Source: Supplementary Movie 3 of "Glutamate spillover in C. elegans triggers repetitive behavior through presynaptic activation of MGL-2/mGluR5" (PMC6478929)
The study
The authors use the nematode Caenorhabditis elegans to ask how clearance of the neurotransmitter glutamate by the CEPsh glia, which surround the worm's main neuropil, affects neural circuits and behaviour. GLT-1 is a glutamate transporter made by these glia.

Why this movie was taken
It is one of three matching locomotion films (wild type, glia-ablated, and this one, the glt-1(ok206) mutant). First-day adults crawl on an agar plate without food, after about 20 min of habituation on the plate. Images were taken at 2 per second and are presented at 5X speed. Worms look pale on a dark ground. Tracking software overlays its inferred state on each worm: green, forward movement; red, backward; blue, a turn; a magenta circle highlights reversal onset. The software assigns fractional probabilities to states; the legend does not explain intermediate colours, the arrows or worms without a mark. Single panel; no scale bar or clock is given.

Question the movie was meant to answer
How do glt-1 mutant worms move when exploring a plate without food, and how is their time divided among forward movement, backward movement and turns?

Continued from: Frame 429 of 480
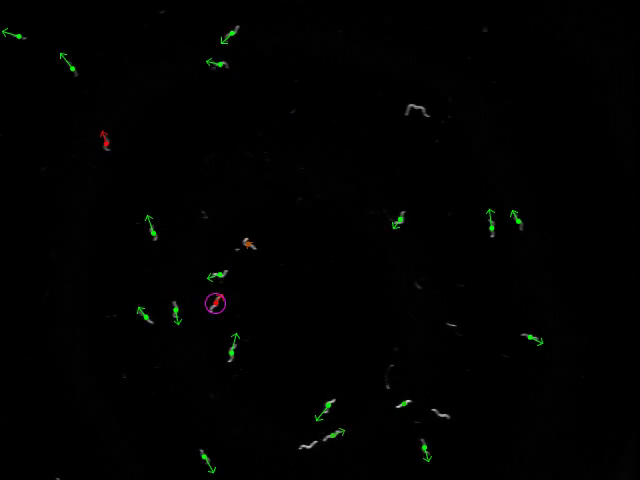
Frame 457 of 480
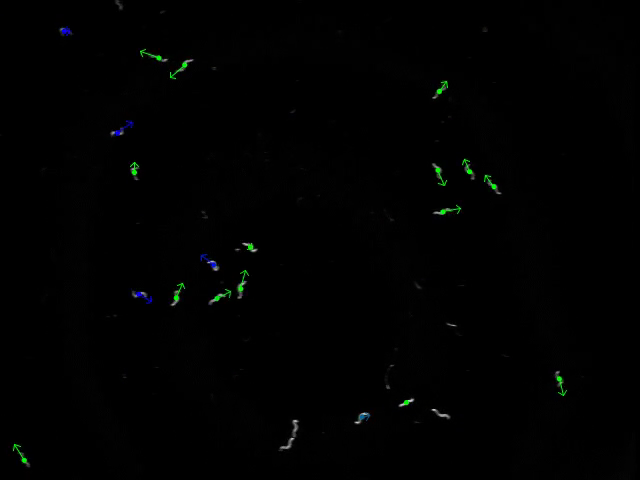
The mutants' reversal circuit fires in a staggered group of three worms below the mid-plate animal. Their backing starts near 438, 443 and 445 with no contact seen, and all three curl into turns. Two are running by 457, nearly opposite to their old courses, while the third still turns. A fourth runner among them never pauses, so chance clustering remains plausible.

Reversal drive also re-fires after aborting. One of the three and the upper-left worm were both backward at 429 but forward by 434 with no turn seen; both back again from about 445-446 and go on to turn. The upper-left worm backs for some eight frames (4 s) before its handover. AVA or its inputs probably stay excitable, as uncleared glutamate would predict, though wild type may do the same.

Two more left-side worms, one at the top-left corner and one farther down, are also turning; each was marked at a reversal onset (449 and 454) and backed for only two or three frames first. The entangled upper pair separates into runs, while a lower pair meets and goes unscored. Fifteen worms are forward, four turning, one intermediate and none backward.

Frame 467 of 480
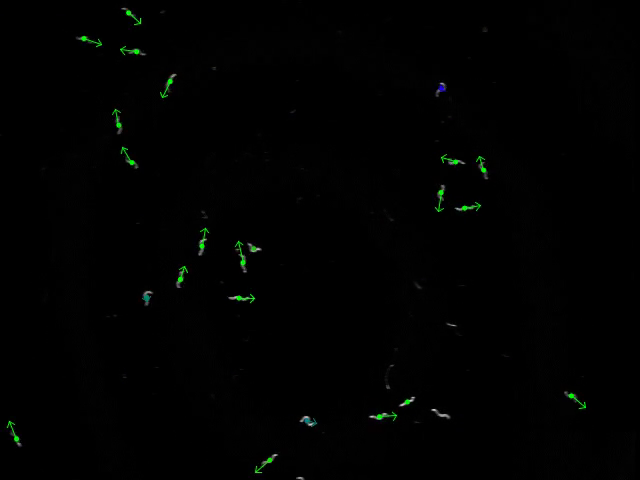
The mutants' forward circuit recaptures nearly all the turning worms at staggered times, so each nerve ring probably sets its own exit. The top-left corner worm and the third worm of the group below the mid-plate animal run by about 459; the latter then steers gradually rightward while staying forward. The upper-left worm that had re-fired stays curled almost in place until about 465 before running by 467, while the lower of the left-side worms only now shifts from turn to a mixed call.

The upper-right worm, touching nobody, creeps forward, starts reversing at 464 and is curled by 467. This handover takes only about three frames, so AVA drive need not last long to precede recruitment of head-bending neurons.

Contact leaves mixed effects. The lower pair separates by 459: one runs off, the other barely advances through mixed calls and bends, whereas right-side runners pass closely without stopping.

Twenty worms are forward, one turning, two intermediate and none backward. Most of the rise comes from completed turns and only two newly scored worms. Excess glutamate, if present, still leaves reorientations brief.

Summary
Forward, backward and turning states reflect competition within each worm's nerve ring. In other work, AVB and PVC promote running, AVA, AVD and AVE drive backing, and head motor neurons such as SMD and RIV shape turns. These glt-1 mutants lack a transporter that normally removes glutamate from this circuit, so spillover is probable, but it is not visible here.

Over 480 frames (about 4 min if each frame is one image), running was the default state. Worms interrupted it with backing, bending and renewed running, often within 10-20 frames (5-10 s). Around frame 231 five worms were backward and six turning, with twelve forward; by 261 many had recovered, some after a second cycle. Frame 307 was a lull with nineteen forward. Reversals returned by 312-321 and continued in scattered, mostly untouched worms through 405-457. At 467 twenty were forward. Entries and exits were staggered, so each nerve ring probably set its own timing.

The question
The mutants explore mainly by forward running but break it often. Leaving out nearly stationary animals, about 83% of scored worm-frames are forward, 5% backward, 9% turning and the rest mixed. About 107 reversal onsets are marked, roughly 1.5 per worm per minute. Backing is short, typically about four frames (2 s), and about two thirds of reversals lead into a turn; the others go straight back to running.

Scored the same way, the matching wild-type film is about 91% forward, 2% backward and 5% turning, with 17 onsets, roughly 0.4 per worm per minute. All 16 that could be followed led to a turn. The glia-ablated film resembles the mutant in onset rate (about 1.5 per worm per minute), with less forward time (about 75%). So, in these films, losing GLT-1 goes with about four times as many reversals, many aborted or brief, rather than with long backing.

These are single plates. The mutant plate carries nearly twice as many scored worms, so more contacts may add reversals; touching worms go unscored and a call of one frame counts as an onset. The films show behaviour, not glutamate, so spillover as the cause rests on other evidence.

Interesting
First, some worms reversed again soon after completing or aborting a reversal (231-261, 372-382, 405-409, 429-446). About a quarter of mutant onsets were followed by another within 15 s, against 1 of 16 in wild type. A constant rate of 1.5 per minute would by itself give nearly a third, so the repeats need no special after-effect or shortened refractory period; a generally raised chance of AVA firing is enough. Confidence is moderate. In other work, raised GLR-1 in AVA goes with more frequent reversals [PMC6944407]. Restore GLT-1 in CEPsh glia, remove candidate glutamate receptors such as MGL-2, and image AVA calcium.

Second, about a fifth of followed mutant turns had no backward call just before (for example 299-303 and 375-378), so head-bending neurons may act without strong AVA drive. About half of wild-type turns were like this, so it is not a glt-1 trait. Several apparent cases proved to follow backing of two or three frames (364, 449, 454). Confidence is moderate. Film faster while imaging AVA, SMD and RIV together, or silence AVA and count the remaining turns.

Third, contact had inconsistent outcomes: a worm backed after running nose-first into a neighbour's side (221), but others ran on (307, 321) or stalled and crawled across (346-364). Touch response may depend on contact site or motor state; in other work, turning worms suppress touch-evoked reversals [PMC10617738]. Confidence is low. Deliver controlled nose and body touches to mutant and wild-type worms during running and soon after reversals.

